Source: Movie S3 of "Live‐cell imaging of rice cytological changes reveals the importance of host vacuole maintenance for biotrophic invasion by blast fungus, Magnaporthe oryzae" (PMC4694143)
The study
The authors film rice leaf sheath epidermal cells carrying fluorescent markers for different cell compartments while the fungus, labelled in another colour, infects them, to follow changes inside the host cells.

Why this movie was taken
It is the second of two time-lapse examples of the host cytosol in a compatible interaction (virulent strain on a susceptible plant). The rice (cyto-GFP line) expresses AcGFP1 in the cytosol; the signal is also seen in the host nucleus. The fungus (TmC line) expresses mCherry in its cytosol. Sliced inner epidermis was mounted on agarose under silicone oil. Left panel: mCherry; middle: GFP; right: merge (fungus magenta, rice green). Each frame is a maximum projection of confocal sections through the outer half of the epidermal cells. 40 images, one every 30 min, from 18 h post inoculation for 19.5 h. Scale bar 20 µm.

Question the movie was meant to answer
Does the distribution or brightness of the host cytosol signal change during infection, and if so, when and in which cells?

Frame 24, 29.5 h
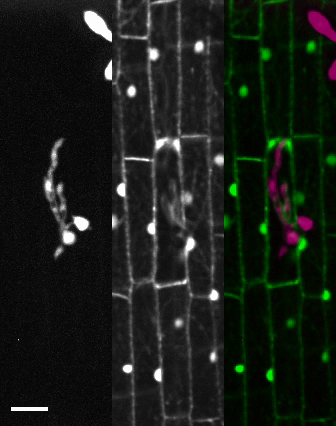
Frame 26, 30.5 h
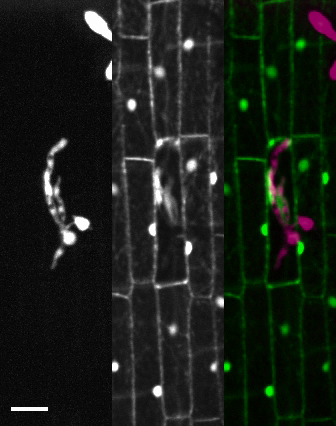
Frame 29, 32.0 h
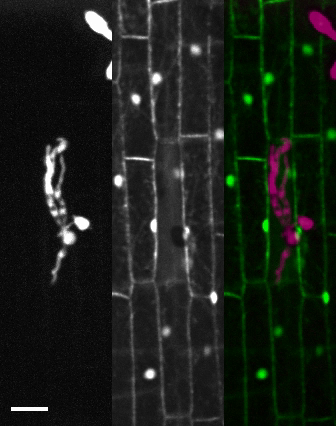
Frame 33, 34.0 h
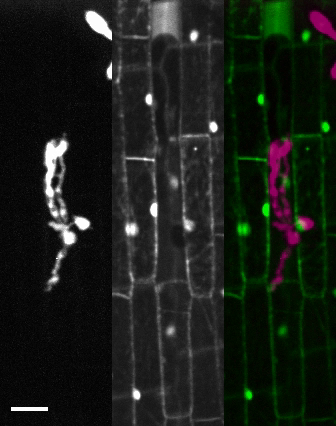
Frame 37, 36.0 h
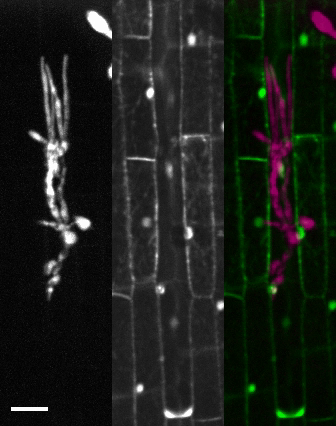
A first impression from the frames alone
The cell ahead starts to fail before any hypha is visible in it. Seen: its nucleus gives way to a dim wedge at 32.5-33.0 h, and a cytosol plug grows at its far end. An even haze replaces the plug by 34.5 h, while the first mCherry point past the wall appears only at 34.0 h. The disturbance begins about 1.5-2 h after the first cell collapses. Inference: a diffusible fungal product, released host vacuolar contents, or a hydraulic or wound signal from the dead cell may prime the next cell. Hyphae in the unimaged inner half could explain it more simply.

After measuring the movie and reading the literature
Next cell fails before fungus visibly enters it
In one rice cell next to a dead, fungus-filled cell, the vacuole began to shrink about an hour and a half before any fungal thread was seen inside, but a fungal tip was already pressed against the shared wall near where it later came through.

Two of five scored neighbours touched by hyphae changed before the fungus was visibly inside, and only one by more than a single frame. The test that would show why, full-depth imaging of the wall with a membrane marker, cannot be run here.

In Movie S3 the first rice cell collapses between 30.5 and 31.0 h. The cell above it is normal at 32.0 h; at 32.5 h its cytosol is piled at its far end. The plug grows for four frames and becomes an even haze at 34.5 h. Fungal signal beyond the wall first exceeds background at 34.0 h. A change in red background coincides with onset, but green signal in control cells is steady, so the host change is real.

The cell was not untouched. A hyphal tip had been at the wall since 29.0 h. In the same frame as the plug a spot of host cytosol appeared at that tip, more than twice as bright as the rest of the wall, near the later exit point. The source paper shows cytosol gathered where hyphae enter second cells. Crossing by an unresolved peg is the simplest inference. Against it, a simulated bright peg over about 1 um would usually have been detected outside the tip's glow, so the peg must be shorter, dimmer or deeper.

Other cells give a mixed record. A left neighbour collapsed one frame before visible entry, with lateral tips already at its wall. The cell below was visibly entered at 33.5 h, showed its spot at 34.0 h and a clear plug at 35.5 h. A second left cell was entered by 36.0 h and did not change by 37.5 h. In Movie S2 the next cell plugged about 6 h after entry. Two right-hand neighbours with no visible entry stayed intact. Contact therefore fits better than a general signal from the dead cell, but neither contact nor entry fixes the timing, and four of the five cells are from one site.

The paper says vacuoles shrink sooner in second-invaded cells, counting from invasion, and speculates that effectors may lower immunity in neighbours beforehand. I found no report of shrinkage before visible entry. A later study says uninvaded neighbours of dead cells stay viable. What is left as new is a small exception in timing at one site, useful as a caution about timing from visible hyphae. It is not evidence of a diffusible death signal.

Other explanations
1. Factor acting across an unbreached wall from the touching tip (about 22%). For: no resolved hypha in B for 1.5 h; D also changes one frame before visible entry. Against: in S2 hyphae press on the end wall from about 31-32 h with no plug until 42.3 h. Not separable here from an unresolved peg.

2. Hyphae hidden in the unimaged inner half (about 10%). For: only the outer half is projected. Against: all hyphae later seen in B arise at the shared wall. Not excluded; this is the first reader's stated refutation and cannot be run on these data.

3. Released vacuolar contents, hydraulic or wound signal from dead A (about 5%). For: onset 1-2 h after A. Against: F borders A and is intact 6.5 h later; the paper's Figure 5A marks the S2 first cell as shrinking or disrupted at 34 h, but the next cell plugs at 42.3 h; PMC8248803 reports uninvaded neighbours of dead cells remain viable. Two S3 side cells are few, and end walls may differ from side walls.

4. Imaging damage or infection beyond the cropped top edge (about 3%). For: B's far end is at the frame edge; background changes at onset. Against: controls unaffected, no excess mCherry at the far end.

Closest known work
Nearest: PMC4694143 (opened, source). Same shrink-then-collapse sequence, early in neighbours. Left as new: in this movie one neighbour clearly, and one by a single frame, changes before visible entry.

PMC8248803 (opened by passages). First-invaded cell shrinks, ruptures and dies before hyphae cross; spread more than an hour after rupture; leading hyphae already close to the wall; uninvaded neighbours viable, biotrophy re-established in second cells. B's order differs from that, though a hyphal tip already touches it.

PMC4802709 (opened by passages). Same enlarged bright cytoplasm in invaded and wounded rice cells; effectors move to uninvaded neighbours. No shrinkage ahead of hyphae in passages read.

PMC5053420 (opened by passages). RBF1 promoter re-induced in hyphal cells about to enter the neighbour. No neighbour vacuole timing in passages read.

PMC12164592 (abstract opening only). Pmk1 regulates PWL2 at cell-to-cell movement.

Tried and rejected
- Correction: an earlier draft counted 1 of 4 S3 neighbours; the direct wall-crossing test adds D by one frame, so 2 of 4.
- Splice, repeat, drift: none near onset.
- Dim hypha in B by pooling: none above controls.
- Peg simulation: weakens a long bright peg, leaves a short or dim one or one inside the tip glow open.
- Spot as an early warning of entry: not supported in C, where mCherry was seen first.
- Rule that neighbours fail before entry: rejected by C, E and S2.
- Rule that entry promptly causes shrinkage: rejected by E and S2.
- S4 neighbour test: outline too dim. S5 order: not measured, by eye only.
- One script stopped on an edge error, rerun in a check.

